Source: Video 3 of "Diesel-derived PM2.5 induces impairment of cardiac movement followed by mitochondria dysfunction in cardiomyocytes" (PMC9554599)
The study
The authors expose HL-1 cells, a mouse cardiomyocyte line that keeps differentiated cardiac electrophysiological properties, to diesel-derived fine particulate matter (PM2.5, size below 2.5 µm) and study its effects on the cells, including their mitochondria and calcium handling.

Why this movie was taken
It is one of three movies of calcium fluctuation, at 0, 10 and 100 µg/mL PM2.5. This one is labelled 100 µg/mL, the highest of the three doses. Cells were treated for 12 h, then loaded with the calcium indicator Fluo-4 AM (5 µM, 1 h, 37°C), rinsed with Tyrode's solution and filmed by fluorescence microscopy. Single panel, shown in grey; brighter means more Fluo-4 signal, which rises with calcium. The paper does not say what the very bright spots are. The label reads 30 fps; there is no clock, and it is not stated whether this is the recording or the playback rate. Many file frames are repeats. Scale bar 50 µm.

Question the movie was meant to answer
After this treatment, does the calcium signal in the cells fluctuate over time, how often, and over how much of the field?

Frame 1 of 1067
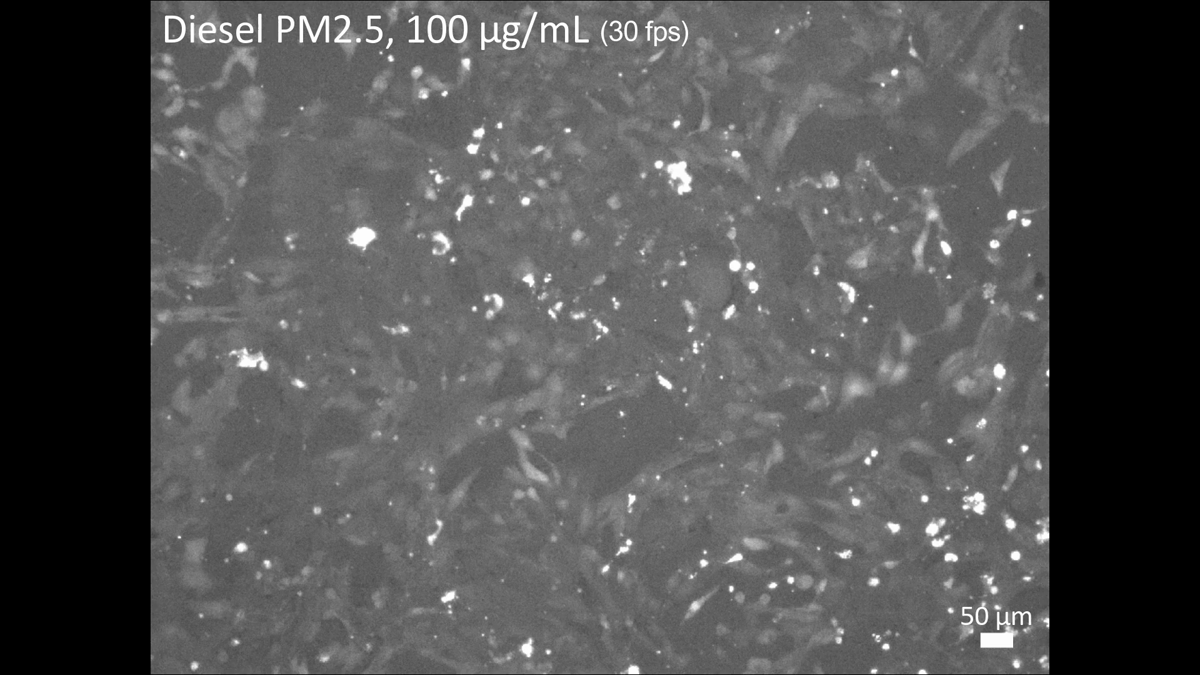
HL-1 cells are atrial-derived mouse cardiomyocytes that, in healthy confluent culture, fire spontaneously. From other work, each action potential opens L-type calcium channels, the entering calcium triggers ryanodine receptors to release more from the sarcoplasmic reticulum, and SERCA and the sodium-calcium exchanger then clear it. Gap junctions pass the depolarization between neighbours, so a coupled sheet can flash almost together. Fluo-4, trapped in the cytosol by esterases, reports those transients, and the movie asks whether they persist after 12 h in the highest PM2.5 dose, how often they come and how far they spread. Mitochondria matter because calcium pumping and ion gradients cost ATP.

Here most cells carry a low, fairly even Fluo-4 signal, as expected near resting calcium, although one frame cannot separate rest from a sustained level. The layer is uneven: spread, overlapping cells form a dim sheet, while spindle-shaped and branched cells border dark areas with little or no cell signal, which could limit conduction. Scattered among them are very bright, compact bodies, single or clumped. These may be rounded, dying cells flooded with calcium, dye-retaining debris, or particle aggregates; a still image cannot decide, nor can it attribute the gaps to PM2.5 without the untreated culture.

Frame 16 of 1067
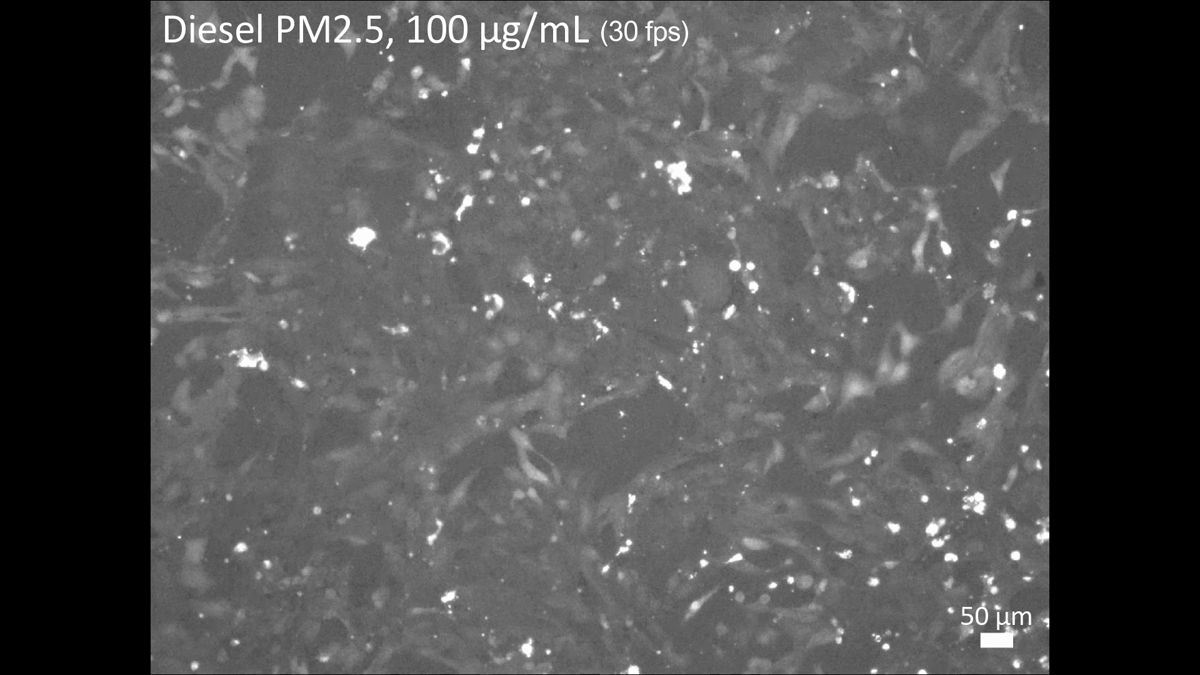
Two groups of cells on the right of the field fire calcium transients while a third is clearing one that began before filming. The broad, flat cell with a dark, round nucleus-like area in the lower right and its overlapping neighbours start bright and lose about 4% of their Fluo-4 signal without moving. At the same time, the large rounded cell near the right edge and the elongated cells beside it brighten by about 8% from frame 7, and the chain of brighter branched cells brightens by about 3% from frame 9. The sheet is therefore beating from the first moments, and different parts of it stand at different phases.

From other work, each rise is calcium entry amplified by ryanodine-receptor release; SERCA then returns most of the calcium to the sarcoplasmic reticulum and the sodium-calcium exchanger expels the rest. The movie does not show which clearance route dominates. Bleaching cannot explain a local fall beside local rises. The flat cell peaked before its neighbours at the edge, so one event may be passing from it to them, but a single beat cannot establish that. Most of the left side stays level, and the compact bright bodies show no change, though saturation could hide one.

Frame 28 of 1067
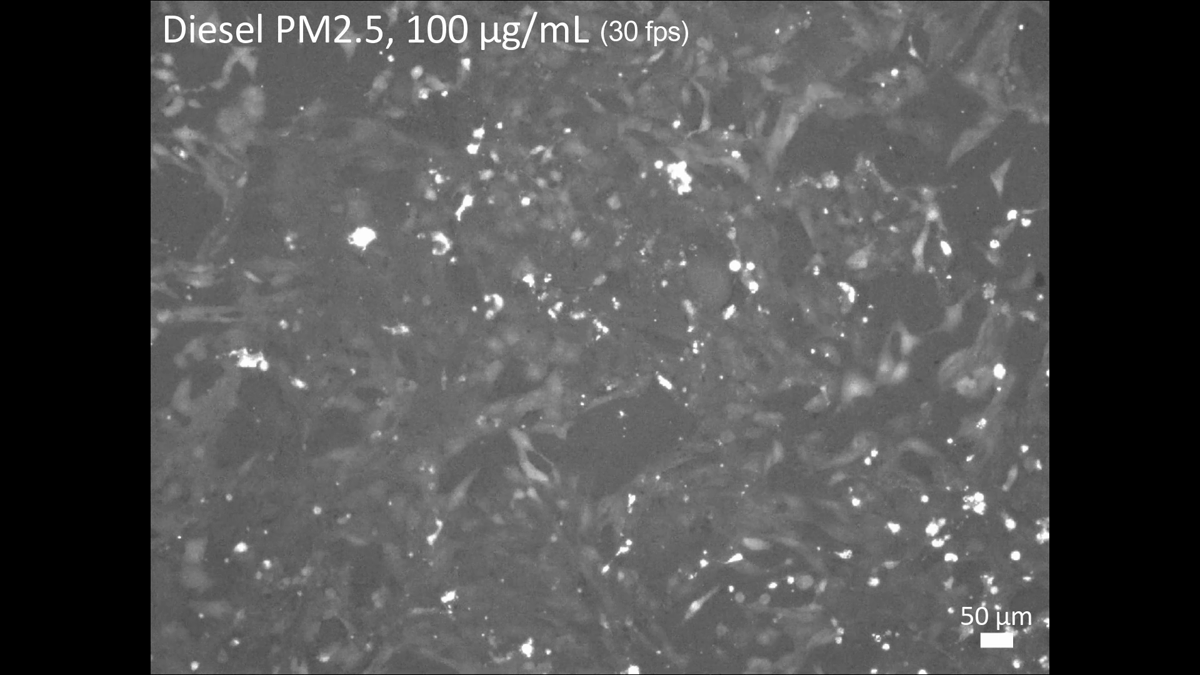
A group of cells in the upper middle of the sheet fires a calcium transient. Elongated cells beside the large bright clump, the broad branched cell bordering the dark gap, a very faint spread cell inside the gap and fainter cells farther left gain Fluo-4 signal together from frame 17–19. The branched cell rises by about 8–9% within a few file frames, then fades gradually and is still above its starting level now. This fast rise and slower fall, without any change in shape, fits calcium release followed by pumping and extrusion, so these cells keep a working release and clearance cycle after the highest dose.

The near-simultaneous rise across many neighbours suggests electrical coupling through gap junctions, though the onset is too quick here to show a direction of spread. The right-edge cells and the bright branched chain, which fired about ten file frames earlier, are now fading, and the lower-right flat cell reaches its low point. Activity is therefore regional and out of phase, probably from patchy conduction or separate pacemaking groups. Much of the left side does not join in. One event per group gives no rate, and PM2.5 cannot be blamed without the control.

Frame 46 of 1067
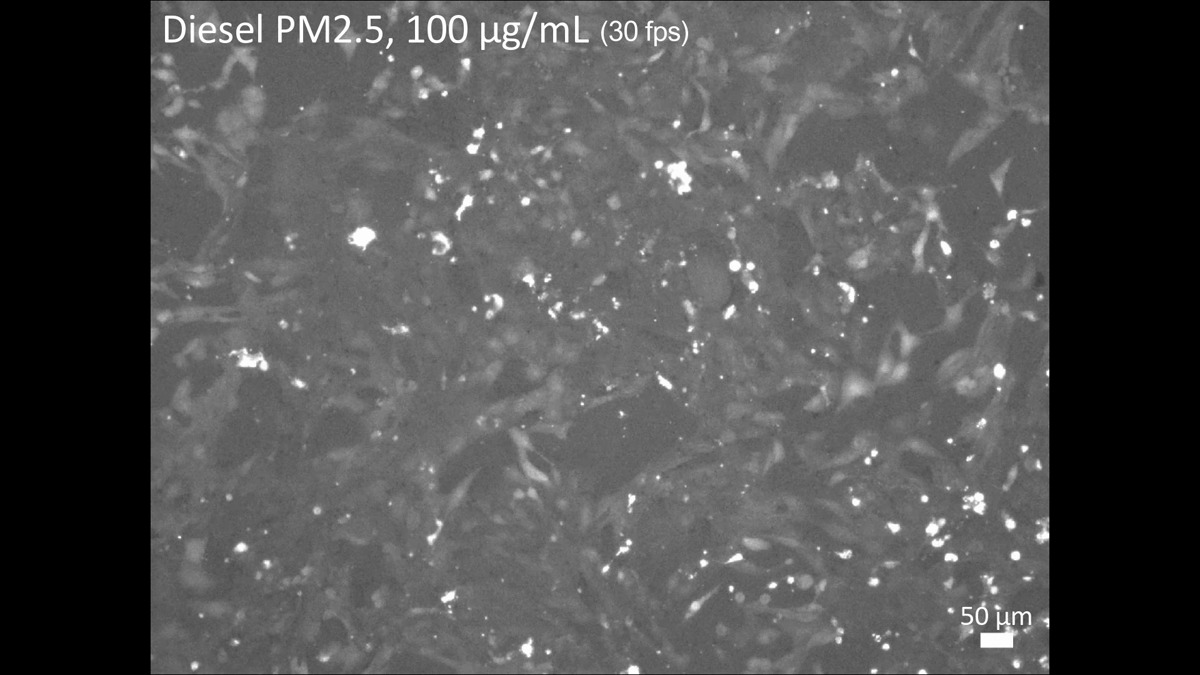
The upper-middle cells finish the recovery phase of their transient while the chain of bright branched cells fires again. The elongated cells beside the large bright clump and the broad branched cell at the dark gap lose their remaining excess Fluo-4 signal, mostly early in the interval, and return close to the level they started from. This is what net calcium removal back to the resting balance looks like, so these cells can clear essentially all the calcium they release. Fluo-4's own binding can stretch such a tail, and with an uncertain time base I cannot call the clearance slow or impaired.

The branched chain brightens abruptly by about 3% at frame 45, 36 file frames after its first rise. Its high steady brightness hides a real beat: it is an excitable group with its own timing, probably with more dye or more cell thickness. The lower-right flat cell also begins to rise just as the interval ends, while the right-edge cells are still quiet. The compact bright bodies stay level, which leaves their identity open.

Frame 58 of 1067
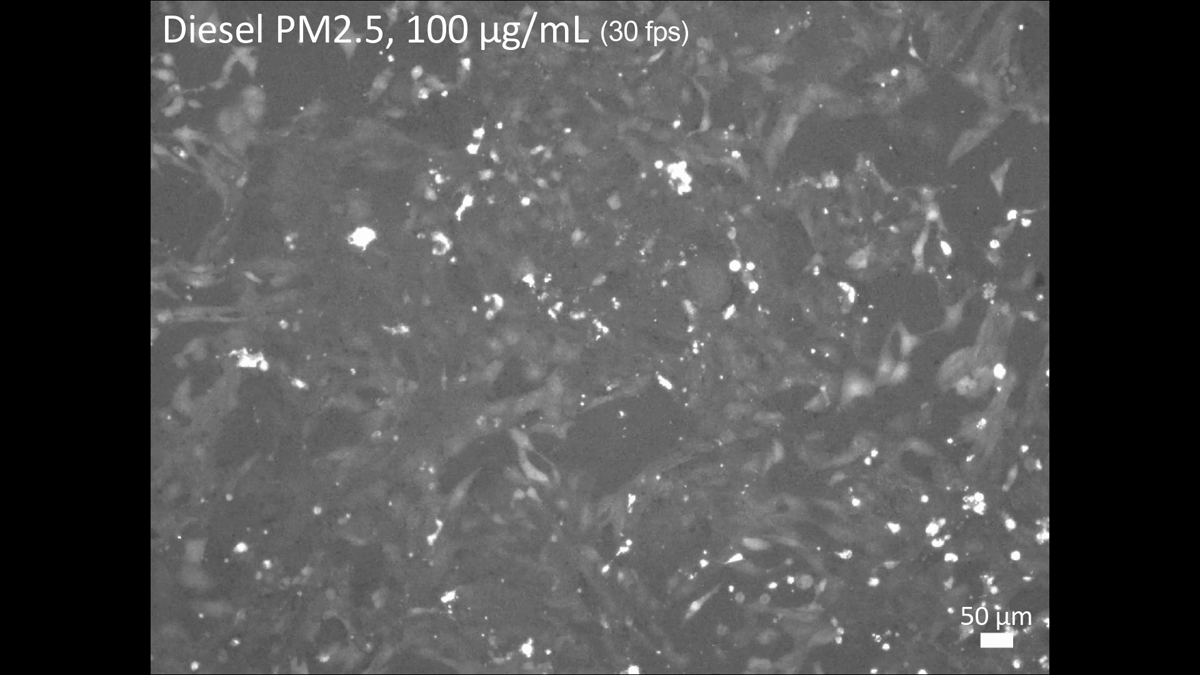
The lower-right cells fire a full calcium transient, and the order within the group is now visible. The broad, flat cell with the dark nucleus-like area and its overlapping neighbours rise first, by frame 49, together with or just ahead of cells at the lower right margin. The large rounded cell near the right edge and the elongated cells beside it follow at frames 51–53 and are still raised now, while the flat cell has begun to fade. The same flat-before-edge order fits the start of the movie, so one impulse probably crosses this group through gap junctions rather than each cell pacing itself.

The right-edge cells fired at frame 7 and again at frame 51, a gap of about 44 file frames, or 1.5 s only if 30 fps is real time. Release and clearance can therefore repeat in the same cells after the highest dose. The upper-middle group does not join, and the bright branched chain, which fired just before, is only slowly fading from its own beat. Three neighbouring regions are thus keeping separate time, which strengthens the case for poorly coupled patches.

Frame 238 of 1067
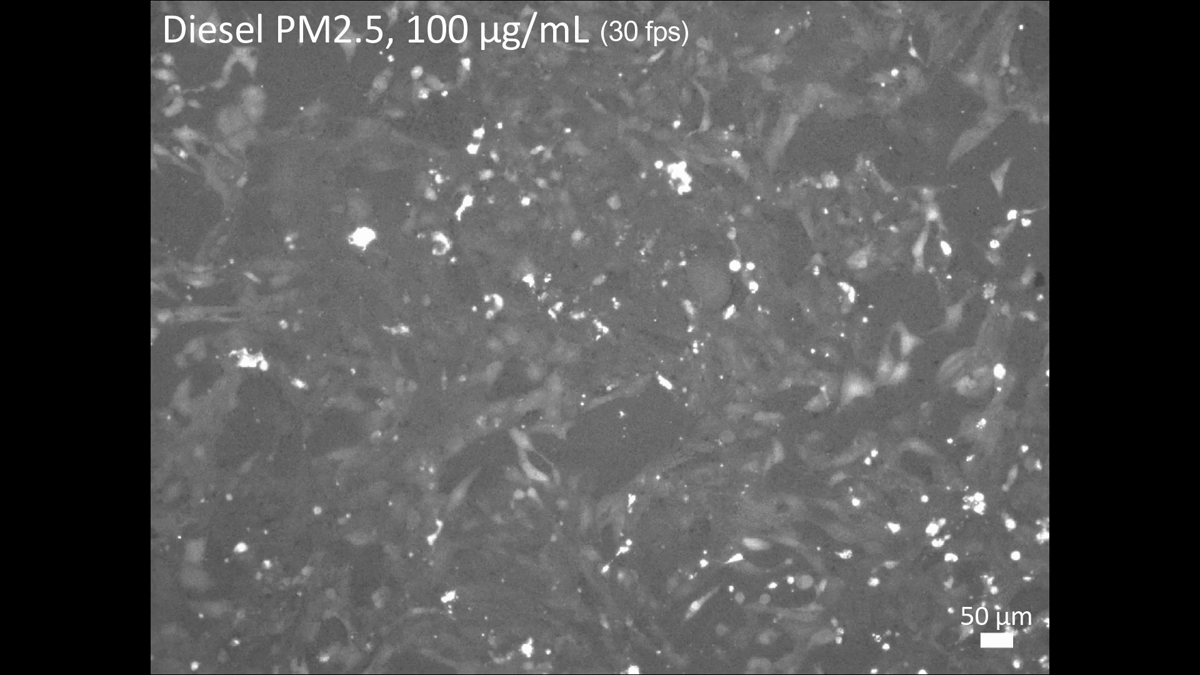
Three groups of cells beat repeatedly through this stretch, each at its own regular interval. The upper-middle cells fire at about frames 77, 135 and 191, some 57 file frames apart. The lower-right flat cell fires four times, at about 89, 135, 181 and 229, with the right-edge cells following each of the first three roughly nine file frames later. The chain of bright branched cells fires six times, about every 30 frames. If 30 fps is real time, these are about 32, 40 and 60 beats per minute. Every rise is abrupt and every fall slower, as expected for release followed by pumping and extrusion.

The upper-middle and right-edge cells fire almost together near frame 190, but their preceding beats were some ten frames apart. Two clocks of different period produce exactly such coincidences, so no intermittent pathway between them is needed. Within the lower group the fixed order is better evidence of conduction: the impulse travels from the flat cell to the right edge.

At the current frame the flat cell is just past its peak and the upper-middle cells have recovered. No group fails to relax between beats, which argues against progressive overload.

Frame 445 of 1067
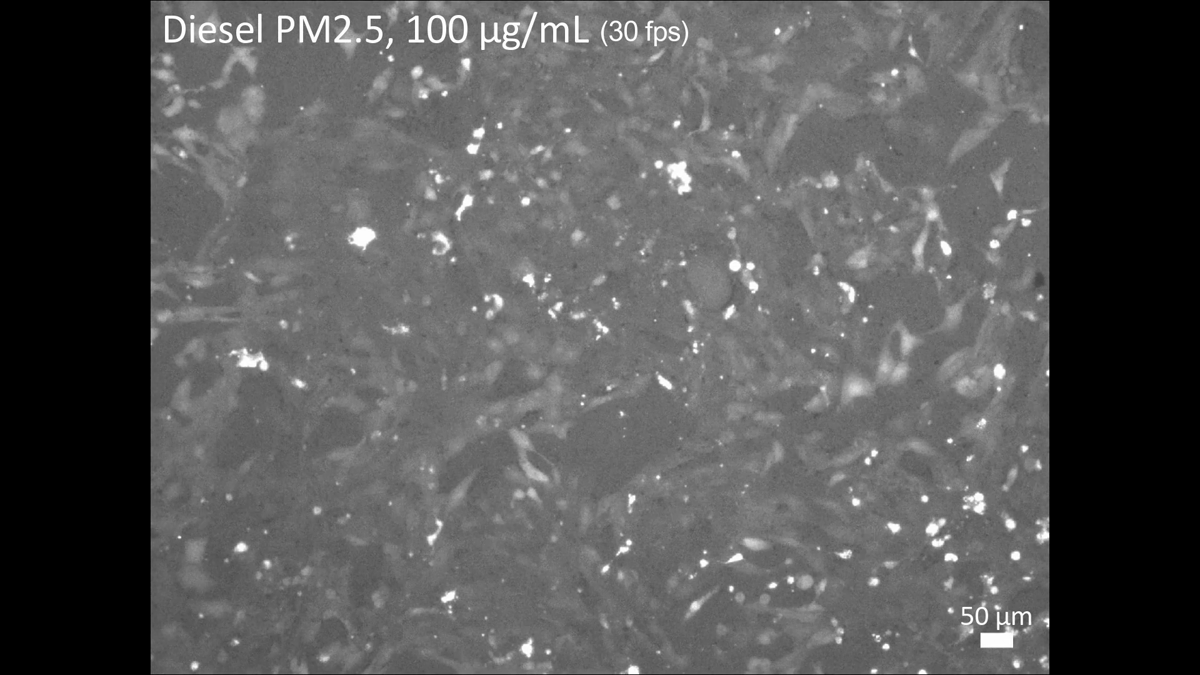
The three groups keep beating at their own rates without a missed or extra beat that I can detect. The upper-middle cells fire at about frames 245, 303, 361 and 415; the right-edge cells at about 239, 283, 325, 373 and 417, each after the lower-right flat cell; and the bright branched chain fires seven times, still about every 30 file frames. The upper-middle and right-edge beats slide past each other, from the edge leading slightly at 239–245, through clearly apart, to coincident at 415–417. That is what two independent pacemakers do, rather than one site driving the other.

Fluo-4 signal creeps upward across the whole field, but it does so equally in the cell-free gap beside the upper group, so it is background or illumination rather than calcium. Measured against that background, the resting level of the beating cells does not change, which means SERCA and the sodium-calcium exchanger keep pace with release.

The left side still shows no rhythmic signal although cells are clearly present there. Those cells are either quiescent or have transients too small to see.

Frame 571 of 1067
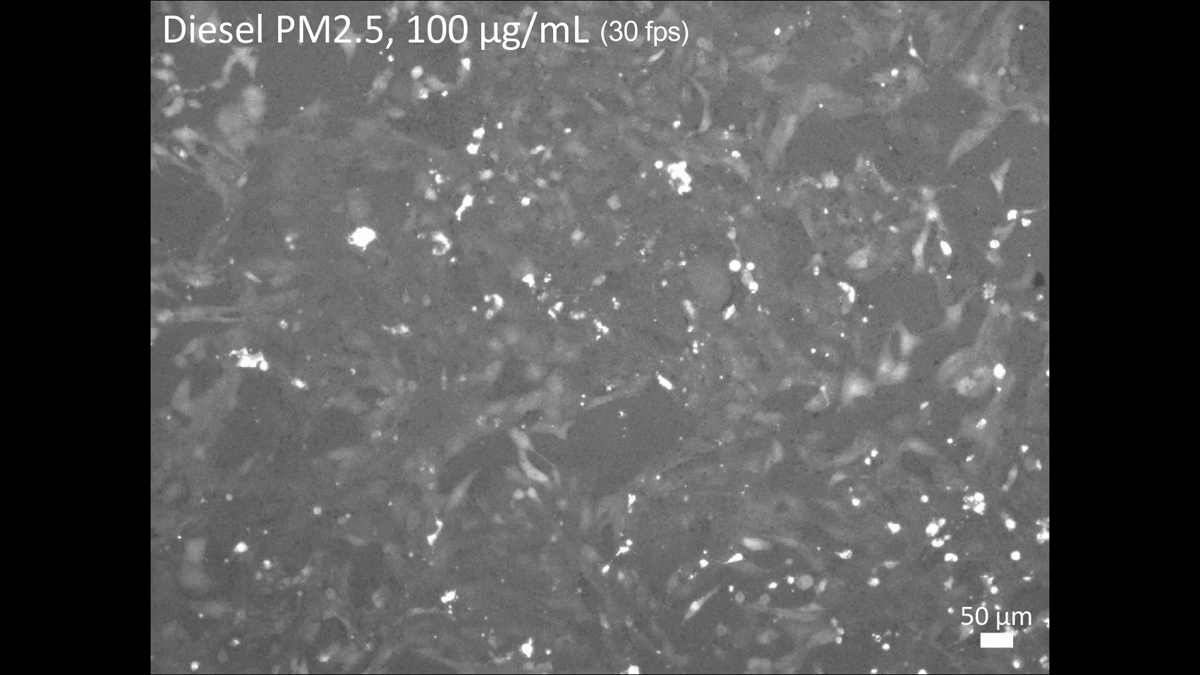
The three beating groups continue on their separate clocks, and two small cells add a slower kind of calcium rise. The upper-middle cells fire at about frames 469 and 523, the right-edge cells at about 461, 507 and 547 after the lower-right flat cell each time, and the bright branched chain four times, between 475 and 569. The upper-middle and right-edge beats are moving apart again after coinciding earlier, as expected of unlinked pacemakers with different periods. All three groups relax between beats, so release and removal still balance.

A small spindle-shaped cell below the branched chain, faintly visible since the start, brightens sharply at about frame 550 and stays bright now, far longer than a beat. A cell wedged between bright bodies beside the large pale disc shows the upper group's beats and, on top of them, a swell from about frame 480 that peaks near 543 and is now fading. Their shapes do not change. These are probably slow store release or calcium leak in single cells, not impulses, because no neighbour follows. Some bright bodies may therefore be cells caught in such a state.

The left side still shows no beat.

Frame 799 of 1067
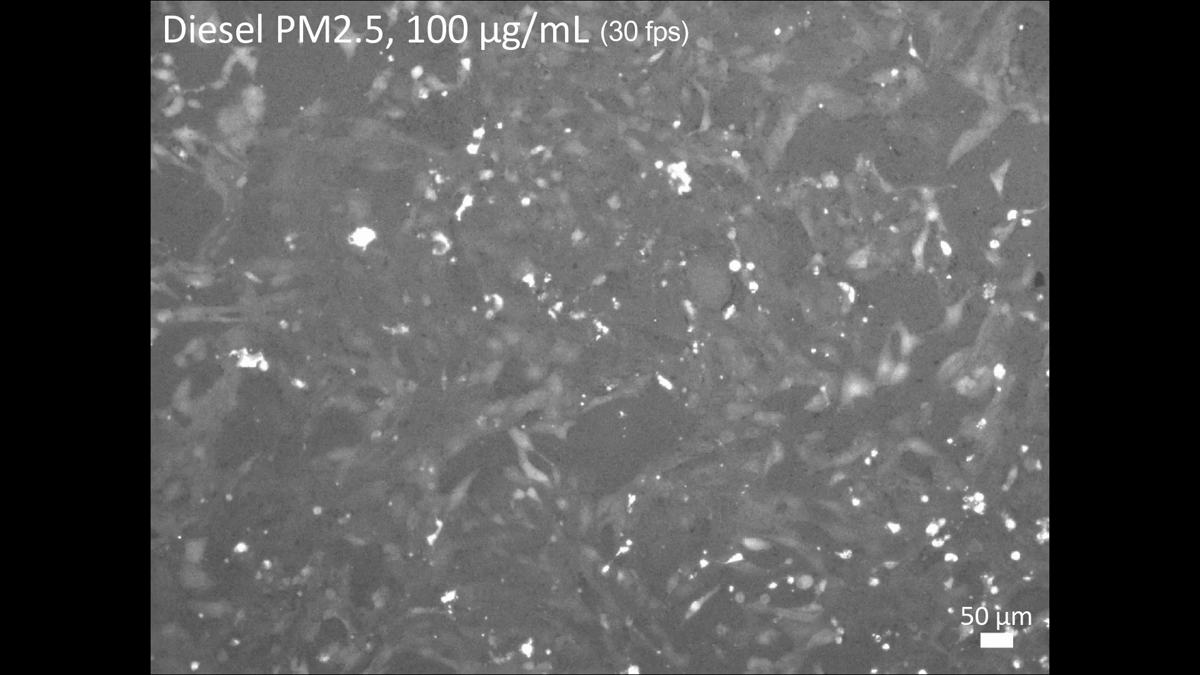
The separate rhythms persist through this long interval. The upper-middle cells fire at about frames 579, 639, 699 and 757; the right-edge cells at about 595, 639, 679, 725 and 765, each trailing the lower-right flat cell by roughly six to fourteen file frames; and the bright branched chain seven times. The upper-middle and right-edge cells coincide at 639, then fall 20 frames apart, then near each other again around 757–765. Their changing order is the beat between two clocks, about 57 and 44 file frames long, whereas the steady flat-before-edge order points to real conduction inside the lower group.

Now the right-edge cells have relaxed and the chain has just fired, so the brightness of each group still reflects its own beat phase rather than calcium accumulation.

The small cell below the chain loses its sudden brightness gradually, by about frame 650, and its faint spindle outline remains in place. The cell between bright bodies by the pale disc has returned to its earlier level too. These were reversible calcium rises in attached cells, not debris that floated away. Another cell, left of the large bright clump, swells from about frame 680, peaks near 760 and is now falling. The left side shows no beat.

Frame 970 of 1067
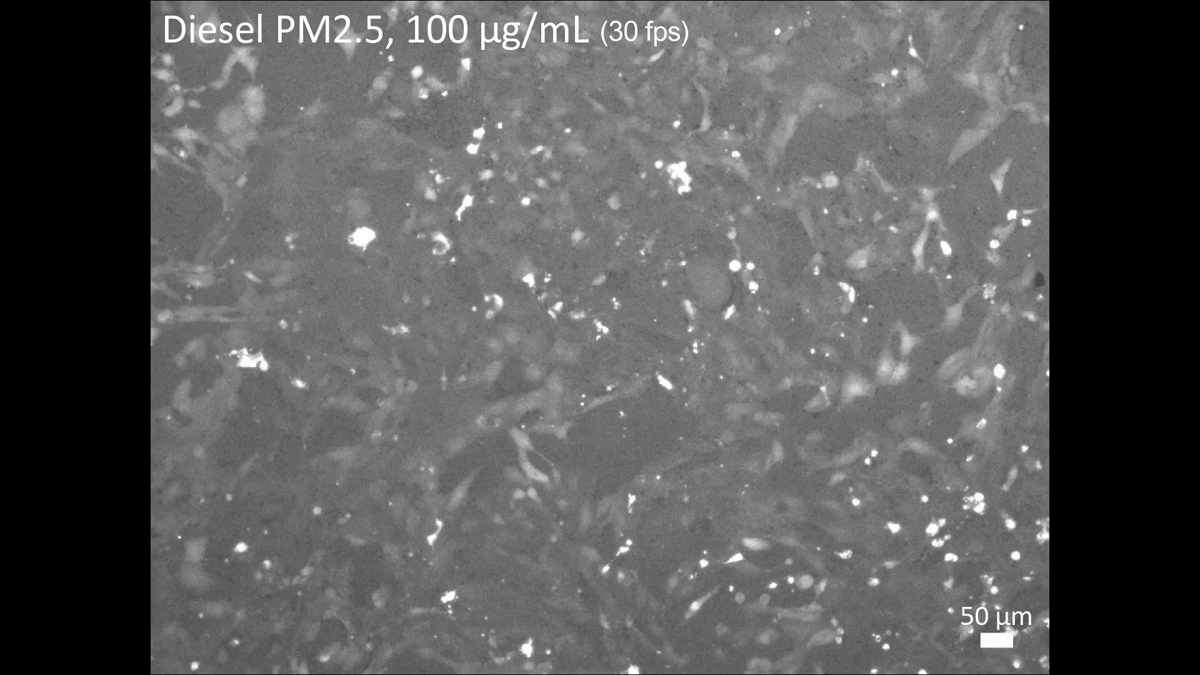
The three groups are still beating on their own clocks near the end of the movie. The upper-middle cells fire at about frames 811, 863 and 927, with the very faint cell inside the dark gap joining each time. The right-edge cells fire at about 811, 851, 895 and 939, again shortly after the lower-right flat cell. The bright branched chain also continues, though a beat near 960 is weak.

Upper-middle and right-edge beats coincide at 811, then the edge leads by about 12 frames near 851–863, then it trails by 12 near 927–939. Because the order reverses within one interval, neither group is leading the other, and a slow gap-junction route or entrainment between them is unlikely. Within the lower group the flat cell keeps its lead, so conduction there is still intact.

Rises in the lower-right flat cell are now roughly half to two thirds of their early size, and those at the right edge are smaller too. This may be Fluo-4 bleaching or loss against a brighter background, or a smaller release per beat; the frames do not separate these. At the current frame the right-edge cells have nearly relaxed. The left side shows no rhythmic transient.

